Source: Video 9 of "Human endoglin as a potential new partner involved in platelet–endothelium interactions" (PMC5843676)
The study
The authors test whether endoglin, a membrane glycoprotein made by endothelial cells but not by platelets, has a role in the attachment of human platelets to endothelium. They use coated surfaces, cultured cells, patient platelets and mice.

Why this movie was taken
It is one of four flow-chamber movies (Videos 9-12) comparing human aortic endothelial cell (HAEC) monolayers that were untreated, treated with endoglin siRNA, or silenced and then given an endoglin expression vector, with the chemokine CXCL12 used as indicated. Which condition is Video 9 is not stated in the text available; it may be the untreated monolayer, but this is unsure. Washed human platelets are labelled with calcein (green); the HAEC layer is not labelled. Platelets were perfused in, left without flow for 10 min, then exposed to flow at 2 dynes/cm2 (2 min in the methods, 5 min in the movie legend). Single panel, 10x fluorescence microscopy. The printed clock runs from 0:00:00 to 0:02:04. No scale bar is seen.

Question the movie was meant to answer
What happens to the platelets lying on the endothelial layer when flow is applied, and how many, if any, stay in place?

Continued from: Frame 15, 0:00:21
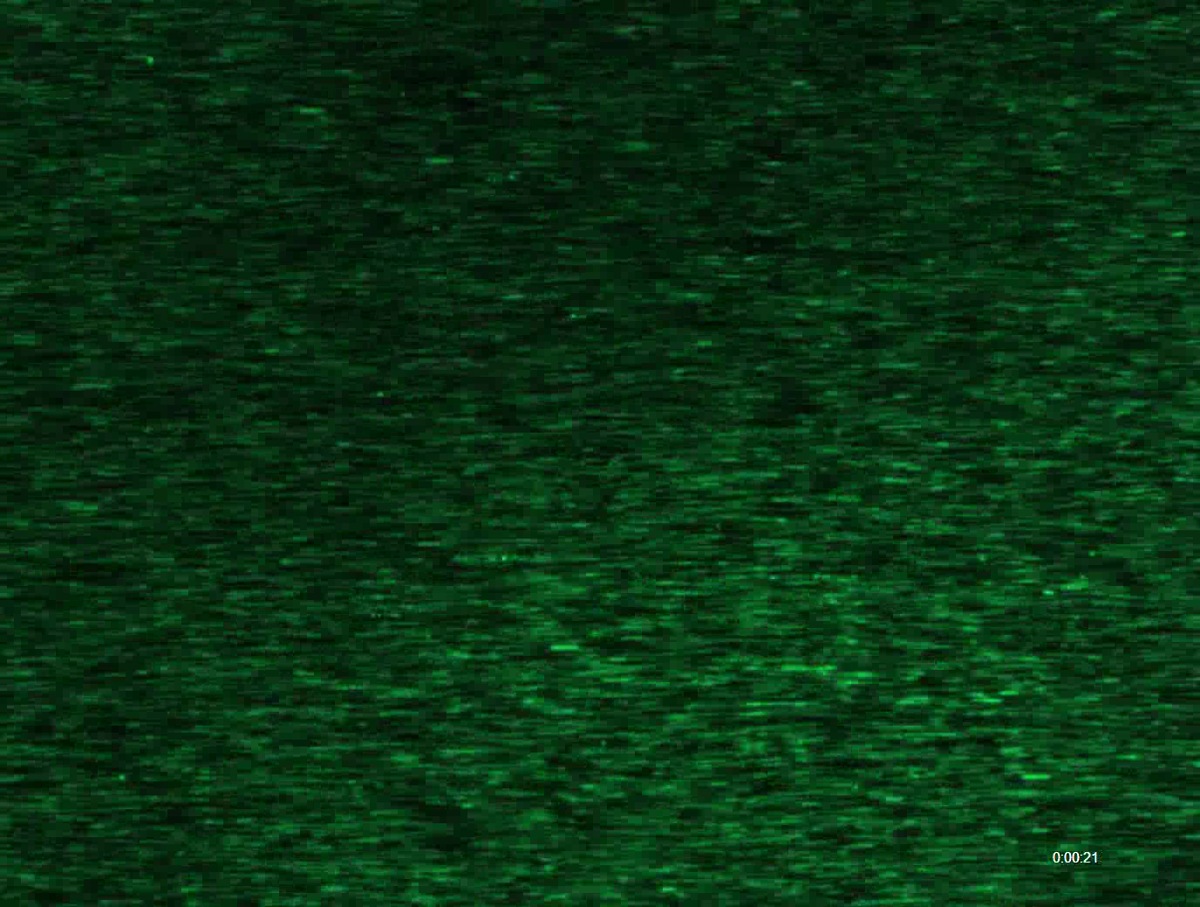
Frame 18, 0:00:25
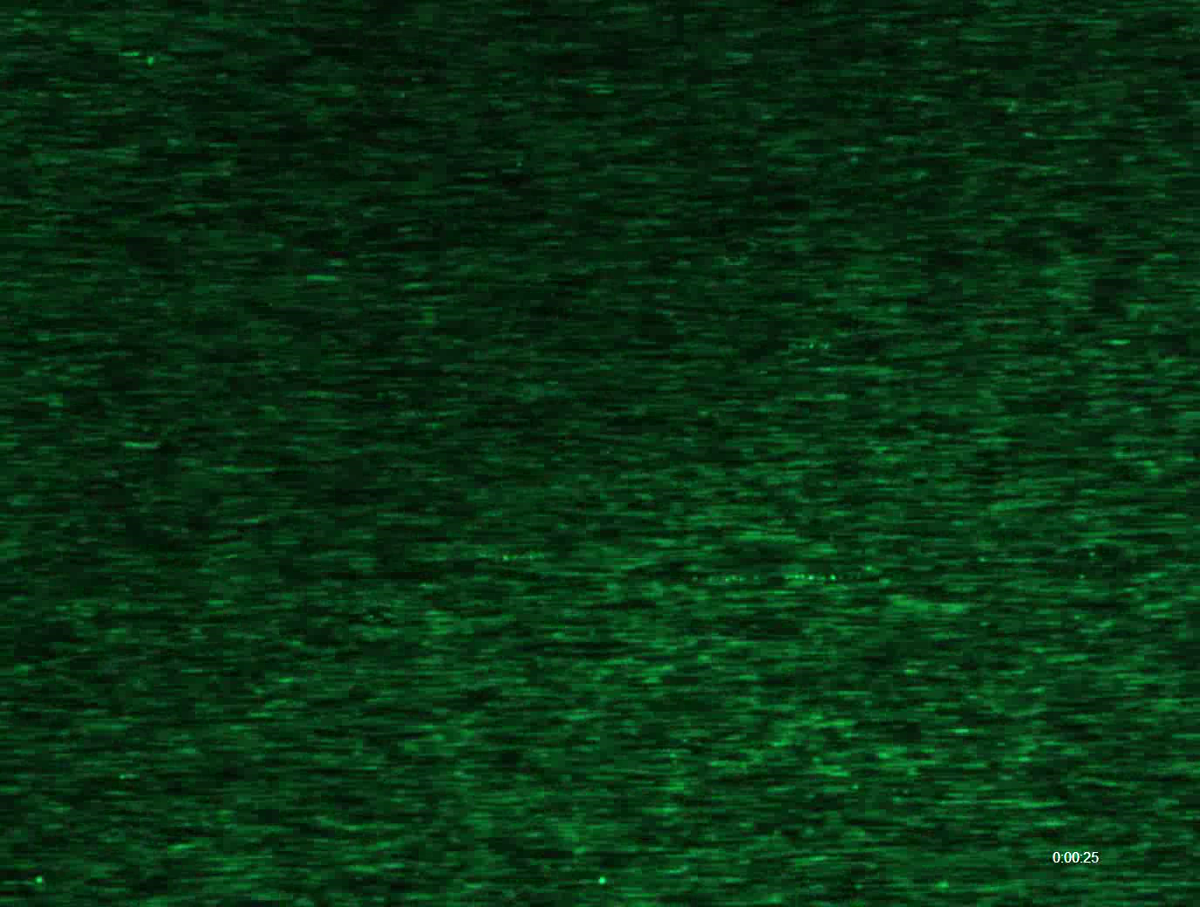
Flow still carries most platelets over the endothelium, and four more seconds have not visibly thinned the traffic, so the attached fraction remains hidden. Streak length shows no clear change, suggesting that the near-wall speed is roughly steady.

A few platelets probably continue to resist the drag: the points near the upper downstream corner and near the lower downstream edge keep their places. The brightest dot of the earlier shorter row also stays where it had moved by 21 s, which fits a platelet that slipped downstream and was then held again, though debris is not excluded. The other candidate in the downstream half can no longer be made out, through detachment or masking.

Two bright, compact points have appeared along the lower edge, and a longer dot row lies just below mid-field, its upstream part where the longer row of 18 s lay. The points could be newly arrested platelets or cells passing slowly, and the row could be several cells along one flow line or retained video traces. The picture barely changes before 25 s, so neither arrival was recorded.

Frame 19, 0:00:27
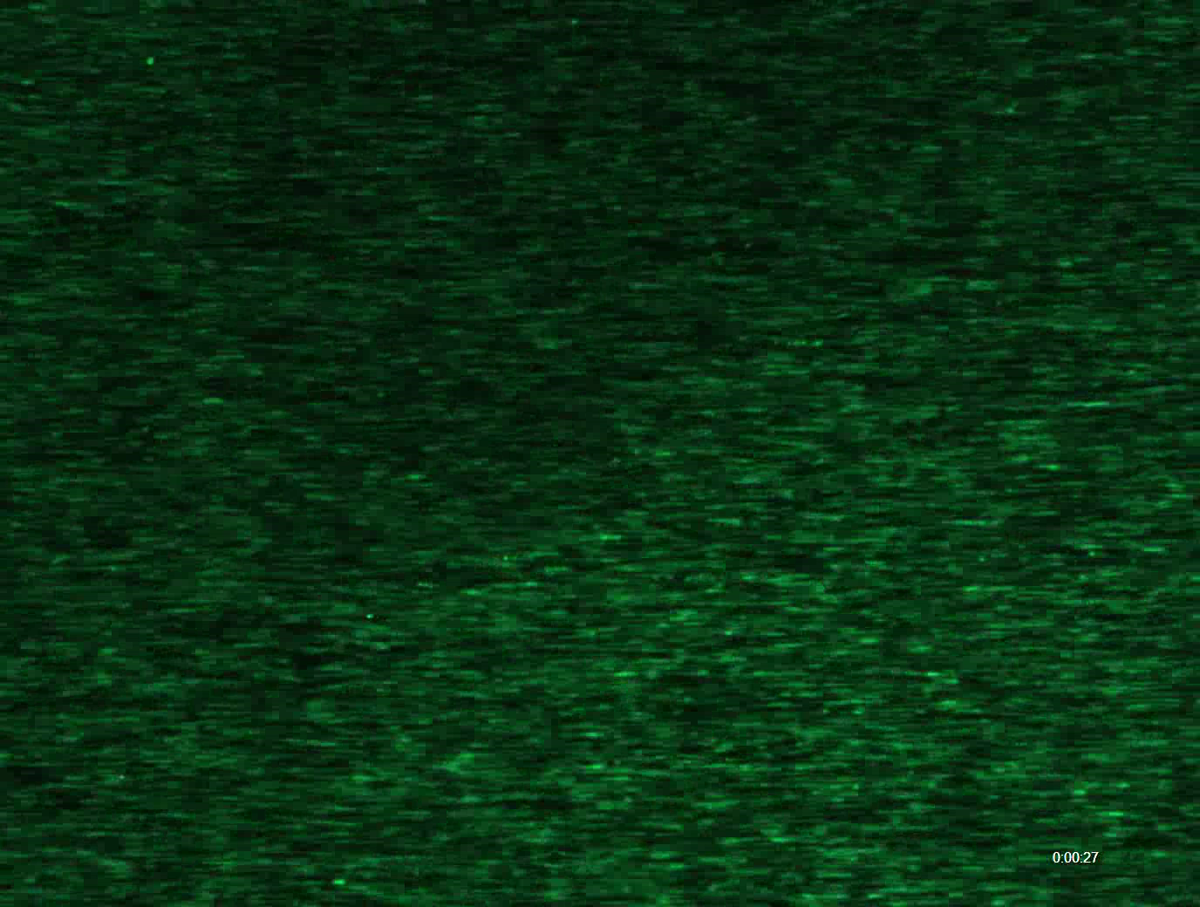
Flow is still carrying most platelets over the endothelium. Streak length and crowding are little changed from 25 s, so nothing suggests a new wave of capture or release.

The two bright points along the lower edge have left their places, so they were not durable arrests. A similar bright body now lies far downstream of one of them on almost the same line, as expected for a cell or small clump carried along. The long dot row has vanished too, which fits passing cells or retained video traces better than a line of bound platelets.

By contrast, the point near the upper downstream corner, the one near the lower downstream edge and the remaining dot of the short row keep their places, the last two faintly. Two small points in the upstream half also recur exactly where they were, adding candidates for held platelets, though fixed debris would look the same. A sharp point downstream of the short row is now clear, but it could be newly arrested, newly unmasked or passing. The held fraction looks small but remains uncountable.

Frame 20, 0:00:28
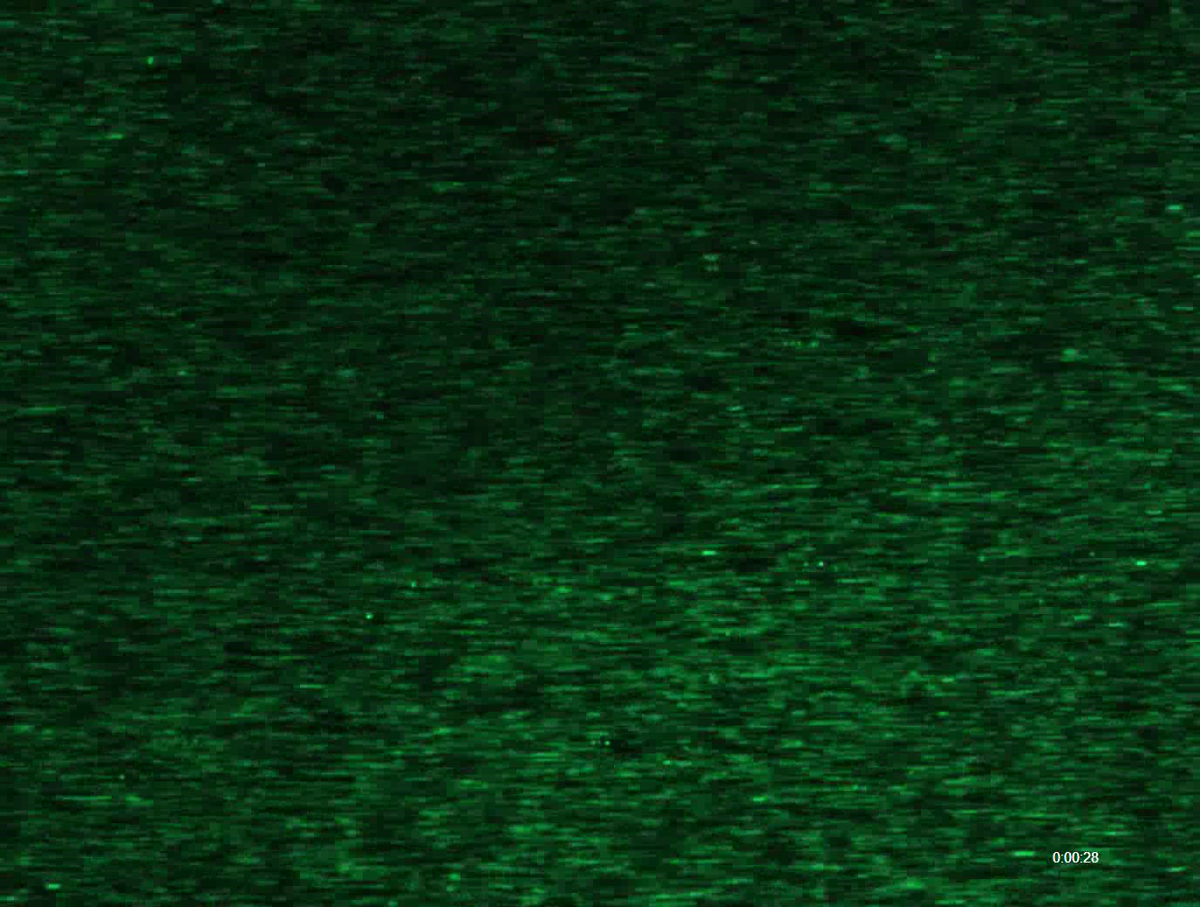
Flow still carries most platelets over the endothelium, with streaks about as long and crowded as a second earlier, so there is no wave of capture or release.

The sharp point that became clear at 27 s in the downstream half is still exactly in place, which makes simple passage unlikely. It is probably a platelet whose bonds carry the drag, though fixed debris is not excluded. The points near the upper downstream corner and lower downstream edge, and the two small ones in the upstream half, also hold their places. A short row of dots above mid-field, in the upstream half, recurs as well. Because several dots stay put, this row looks less like a cell in passage, but its nature is unclear. The dot left from the earlier short row is no longer visible, so that platelet may have been released.

Two new close pairs of compact points have appeared, one upstream of mid-field and one nearer the lower edge. Given how earlier bright arrivals vanished within seconds, these need to persist before they count as captured platelets.

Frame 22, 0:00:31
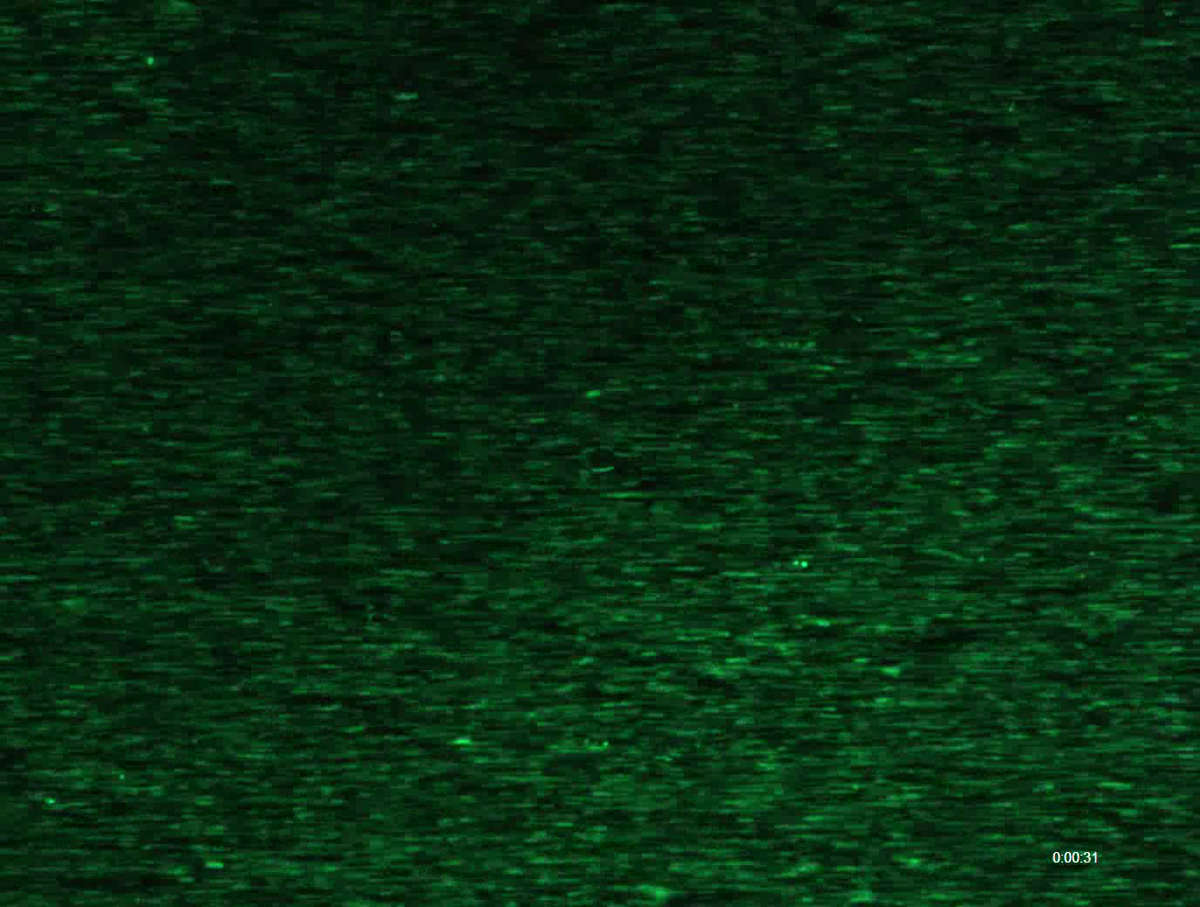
Flow keeps carrying most platelets over the endothelium at a similar speed, but the traffic has begun to thin: total calcein signal falls by almost a tenth from 28 s while the held points stay as bright, so fewer labelled cells are passing.

A few probable attachments now outlast three more seconds of drag: the points near the upper downstream corner and lower downstream edge, and the two small ones in the upstream half, all keep their places. The sharp downstream point I favoured at 28 s is now only a faint smudge, so that reading is weaker; its bonds may have failed, or passing platelets may hide it.

The two new pairs behave differently. Nearer the lower edge, the brighter dot stays within about a platelet width, with more dots just downstream, so it may be a held platelet. Upstream of mid-field, the bright signal now lies about four platelet widths downstream of its 28 s place, on the same line. Cells in free transit cross hundreds of platelet widths in that time, so this is probably a platelet creeping under the drag as bonds break and re-form. The row above mid-field persists but remains ambiguous.

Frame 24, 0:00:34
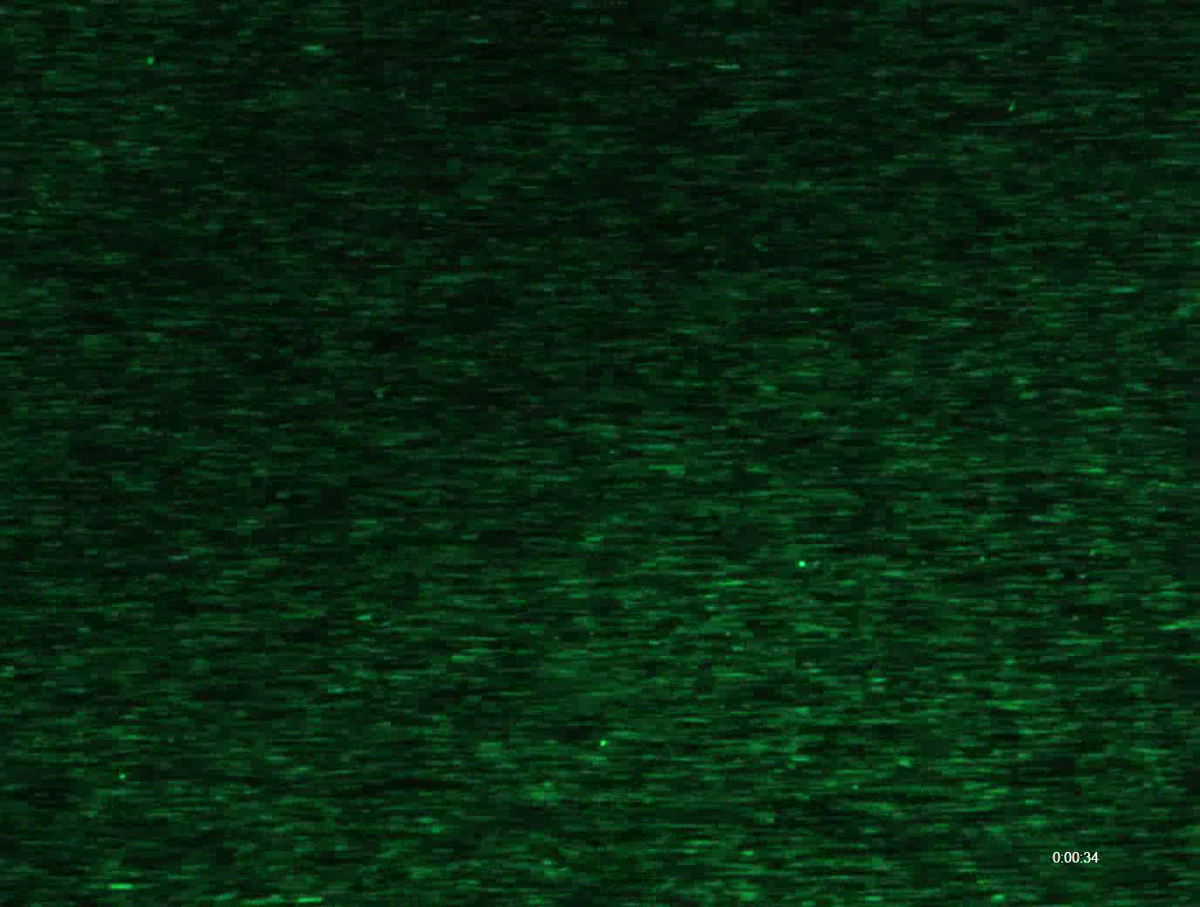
Flow keeps carrying most platelets over the endothelium, with streak length little changed, but the traffic is thinner again by about a tenth since 31 s, and the minority that resists the drag is becoming clearer.

Upstream of mid-field, the bright pair keeps its place at 33 s and becomes one sharp point, within about a platelet width, by 34 s. The platelet that had crept downstream has therefore slowed almost to a stop and is probably held. Its partner may have been released, or the pair may have been a doubled image of a single platelet. Near the lower edge, the brighter dot fades and returns at nearly the same spot without its downstream companions, so passing platelets probably masked it while its bonds held.

The points near the upper downstream corner and lower downstream edge also persist, as does one near the upper upstream corner. The row above mid-field is gone, which argues against firmly bound platelets there. Fixed debris remains possible for each lasting point.

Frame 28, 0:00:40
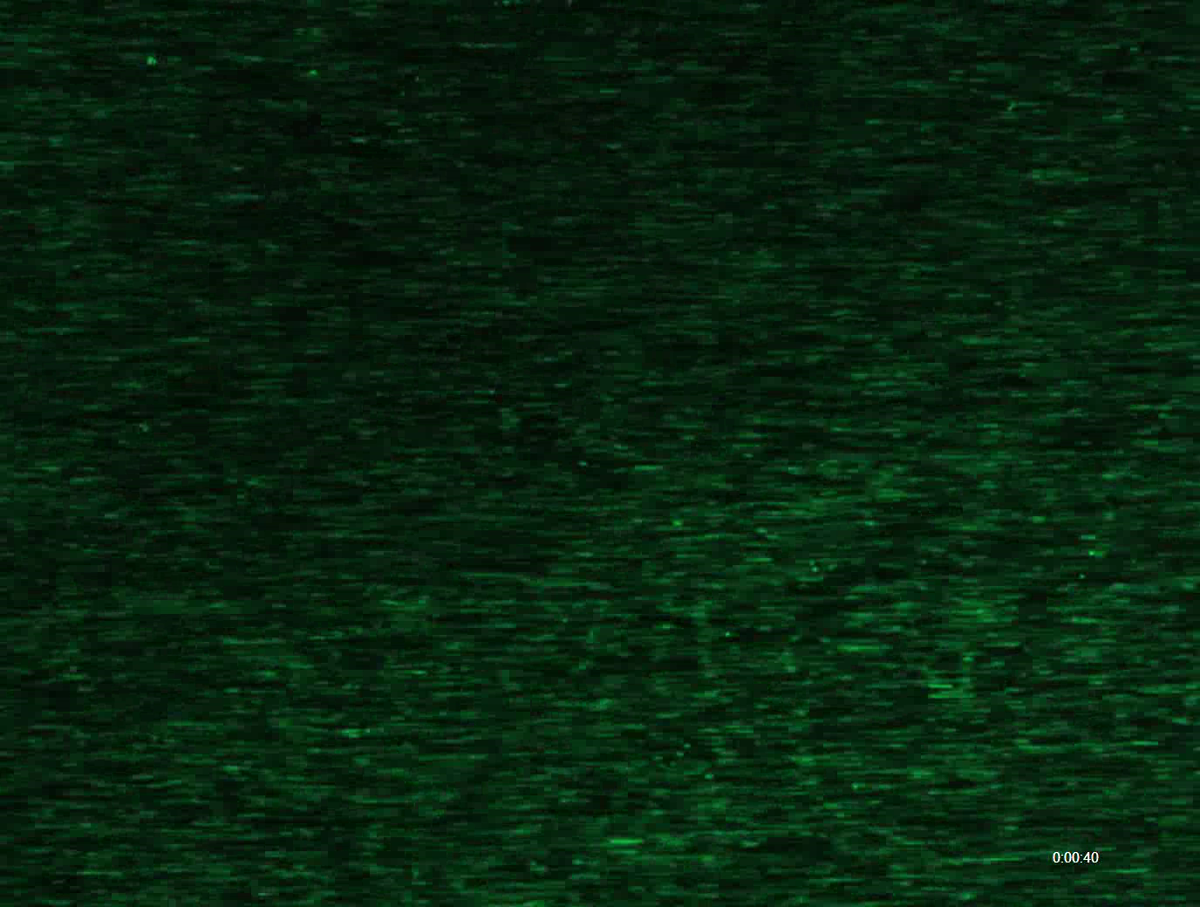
Flow still sweeps most platelets over the endothelium, but the traffic has thinned by about another tenth since 34 s, and streaks are slightly longer, so the slowest cells near the wall may be clearing. The cells resisting the flow now look like a sparse set of small points rather than the brightest ones.

In the upstream half, a point near the lower edge stays in place throughout these six seconds, and two more keep their places toward the upstream edge. A fourth, just below mid-field, shows at the start and end. The points near both upper corners also recur. These are probably single platelets whose bonds outlast the drag, with passing cells masking some of them, although fixed debris would look the same.

Several attachments fail. The bright platelet upstream of mid-field, held at 34 s, is about 17 platelet widths farther downstream on the same line at 36 s and then gone, as expected when its last bonds break. The point near the lower downstream edge, visible in place since the first seconds of flow, is missing from 36 s onward, and one toward the upstream edge, held since about 18 s, is gone at 40 s. Such losses mark these points as cells rather than fixed debris.

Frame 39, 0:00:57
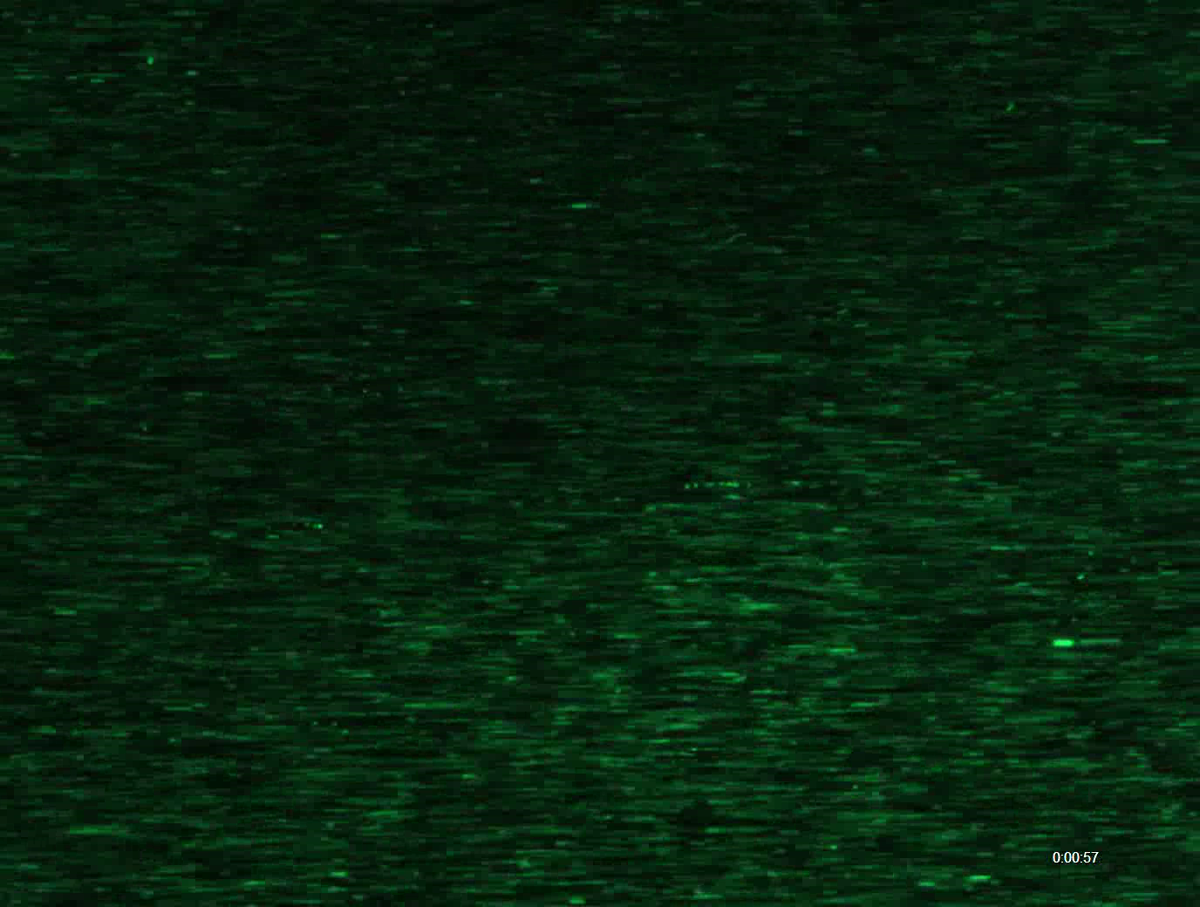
Flow still sweeps nearly all the platelets over the endothelium, but after 17 more seconds of drag a sparse set remains in place. The points near both upper corners, the two toward the upstream edge and the one near the lower edge are where they were at 40 s, as is one halfway down near the downstream edge. If these are platelets, each is probably held by several bonds that share load and re-form, because a single integrin bond under load usually lasts only seconds. Fixed debris could also persist like this.

The point just below mid-field still shows at 46 s but not at 57 s, through release or masking. Close to it, a row of dots has stood on one flow line since about 45 s, and its bright end shifts about three platelet widths downstream by 57 s. Platelets there are probably creeping, hundreds of times slower than the cells passing over them.

The held points have not visibly grown into clumps. They are therefore not recruiting passing platelets, as strongly activated platelets releasing ADP and thromboxane often do. The large bright body is in transit. Crowding has stayed almost level since 40 s, and passing cells still hide part of the attached fraction.

